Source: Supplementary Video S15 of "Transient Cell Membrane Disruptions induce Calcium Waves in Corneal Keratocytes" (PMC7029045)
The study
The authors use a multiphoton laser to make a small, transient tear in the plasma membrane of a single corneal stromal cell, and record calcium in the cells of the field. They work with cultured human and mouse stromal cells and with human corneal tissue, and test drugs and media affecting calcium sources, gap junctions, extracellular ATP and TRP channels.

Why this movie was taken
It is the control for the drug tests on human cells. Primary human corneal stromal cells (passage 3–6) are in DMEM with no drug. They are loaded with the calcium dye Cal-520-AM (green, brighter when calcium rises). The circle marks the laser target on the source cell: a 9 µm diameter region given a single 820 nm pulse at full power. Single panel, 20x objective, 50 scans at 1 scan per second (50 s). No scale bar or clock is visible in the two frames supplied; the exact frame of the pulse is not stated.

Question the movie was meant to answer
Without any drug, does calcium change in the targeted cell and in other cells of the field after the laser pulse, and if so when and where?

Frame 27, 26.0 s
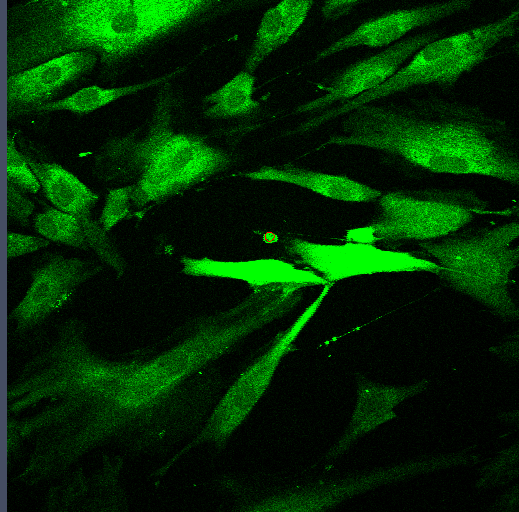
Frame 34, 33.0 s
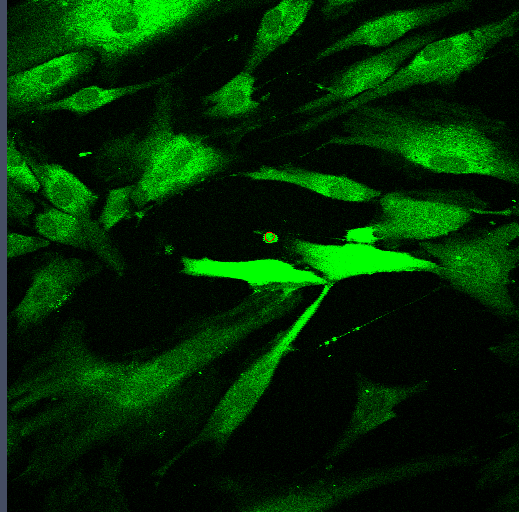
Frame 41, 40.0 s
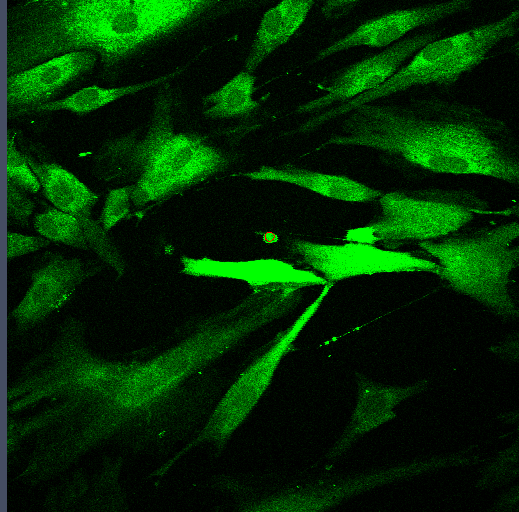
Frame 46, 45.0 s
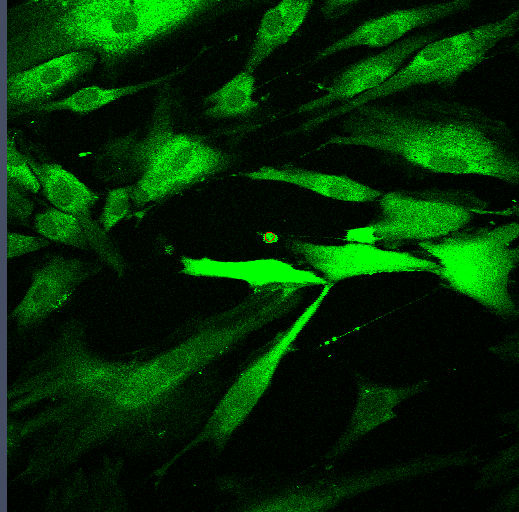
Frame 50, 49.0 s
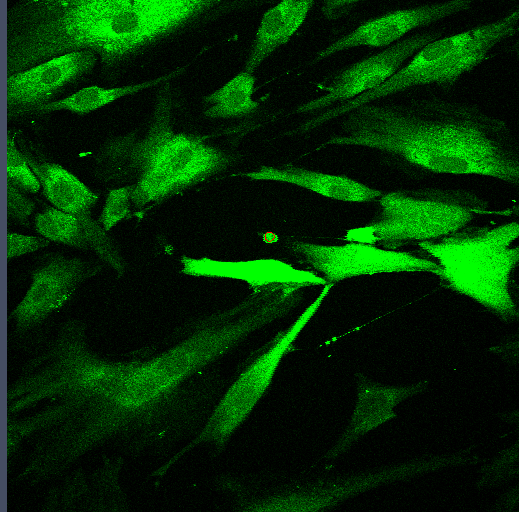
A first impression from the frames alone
A contacting cell fires its own calcium wave nearly 30 s after the source-cell front reached it, while the source is already clearing. Frames: the source front reaches this contact by about 8 s. The broad cell stays near its 1 s level until about 35 s, brightens along the source-facing edge by 39-40 s, then Cal-520 sweeps across the cell at about 8 µm/s (if the circle is to scale) and nearly fills it by 49 s. The source tip dims over the same period, so calcium simply flowing in from the tip explains this poorly. Known: ER release through IP3 receptors has a threshold and can renew itself across a cell. Inference: a weak junction or local ATP brought a messenger slowly to threshold. A spontaneous transient is possible because there is only one event, but its origin at the contact edge argues against that. If this holds, a 50 s recording undercounts responders, and late second-order recruitment could extend the wound signal after the wounded cell recovers.

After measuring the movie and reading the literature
A touching neighbour fires half a minute late
In one recording, a laser wound fills one corneal cell with calcium within about 8 seconds, yet a cell touching its far end stays almost unchanged for about 30 seconds and then sends its own calcium wave away from the contact, a delay of a kind already known between neighbouring cells.

What cannot be settled comes first. This is one wave in one cell. The same contact-edge event appears in 0 of the 5 other movies opened, no drug acts on this contact, and a single frame before the pulse gives no spontaneous rate. The cause is therefore inferred.

What is seen is clear. When the laser tears one end of the source cell, calcium runs through it and half-fills the far tip at 6.3 s. A broad cell lies against that tip and stays near its plateau for half a minute. At about 33-38 s its source-facing edge departs, and the change reaches its far side at 41-44 s. The same test is positive in 38 of 38 blocks of the broad cell and in 9 of 737 true control blocks. The front moves at about 8 px/s, roughly 6-8 µm/s depending on the scale used, and the level ends 2.1-3.2 times baseline at all 13 positions.

Three details change the first reading. A fine process continues from the source tip across the broad cell and is bright from about 8-11 s, so contact is wider than the tip. The source has not recovered: its tip is still over twice its early level at 38 s. The cell above the tip also begins a weaker rise at about the same time (7 of 9 blocks), which hints at a shared signal outside the cells.

A triggered, self-spreading response is the best reading. A straight-line front fits better than a diffusive one, and the gain in brightness exceeds the visible source loss. But the front slows, the fit difference is modest and saturation blurs the budget. The edge rise before 32 s is no steeper than the drift in control cells, so 'slowly to threshold' is not shown.

Chance remains a real rival: a remote cell flickers in this same field, S1 has several, and the one comparably late wave elsewhere, at 45 s in S16, starts without an obvious contact.

The paper shows the broad cell lit in Fig. 7a and plots neighbours firing after up to about 20 s in another field, without describing this wave. Delays of a few to tens of seconds between adjacent cells are already reported and attributed to ATP (PMC11469046); threshold firing after diffusion is an established model (PMC3531288). This is a well-measured single example of known behaviour. A practical remark holds for this movie and S16, 2 of the 6 viewed: a cell is still brightening at the last frame, so 50 s cuts off some late responses.

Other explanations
1. Spontaneous or unrelated transient that happens to start near the tip: about 20%. For: a cell at the top edge, about 230 px away, brightens and decays around 18-30 s in this same movie; scattered remote transients in S1; S16's late wave has no obvious contact; contact-edge waves repeat in 0 of 5. Against: origin at the source-facing edge; upper neighbour departs within the same few seconds. Remote transients could also be ATP-driven.
2. Passive calcium flow from the source: about 8%. For: front slows; the source does lose signal as the cell gains it. Against: summed brightness gained by the broad cell from 36 to 49 s (573,000) is five times the visible source loss (113,000). Both are compressed by saturation and dye response is not linear, so this is only indicative. No fading with distance.
3. Arrival through the thin beaded filament at lower left: about 3%. It brightens weakly late, with no travelling pulse.
4. Wave from a cell outside the field: about 3%. The right edge brightens last.
5. Display, focus or scattered-light artefact: about 1%.

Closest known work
Nearest opened: PMC11469046 (passages): calcium release in one MCF-7 cell gives a delayed rise in adjacent cells 'within a few to tens of seconds', attributed to ATP. Same: size of delay in adjacent cells. Differs: photothermal release, epithelial tumour cells. What is left as new: only one resolved example, in a human stromal cell after a membrane wound, of a late wave starting at the contact edge.
PMC7029045 (source, opened): same assay, neighbour onsets to about 20 s in Fig. 1b.
PMC3531288 (passages): endothelial model in which a neighbour fires when diffused calcium passes a release threshold; average cell-to-cell time only 1.8 s.
PMC5640625 (passages): astrocytes, gap-junction proximal spread 22.6 µm/s, ATP distal spread 9.3 µm/s; speeds are between cells, not within one.
PMC5769656 (passages): wounded MDCK cells raise calcium in neighbours mostly from stores via ATP; no late contact-edge wave in the passages read.
PMC13738708 (opened, abstract only available): endothelium, carbenoxolone-sensitive first ring, ATP and IP3 beyond.
PMC2928752 (not opened; search abstract): IP3 through gap junctions triggers pulses in astrocyte models.

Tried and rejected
Duplicate frames and drift: none. False-positive rate of the onset test: 9 of 737 true control blocks against 38 of 38. Beaded filament as route: no pulse. Entry from the right edge: last to rise. Slow ramp before 32 s: not steeper than controls. Diffusive front law: worse fit, not excluded. Brightness budget: indicative only because of saturation. Signal timing along the fine process beyond x about 475: below noise. Same wave in S1, S16, S18, S19, S20: not found. Junction versus ATP from the single S19 and S20 movies: fields differ too much. Nine literature searches: no report found of a 30 s contact-edge wave in keratocytes; the search covers titles and abstracts only.

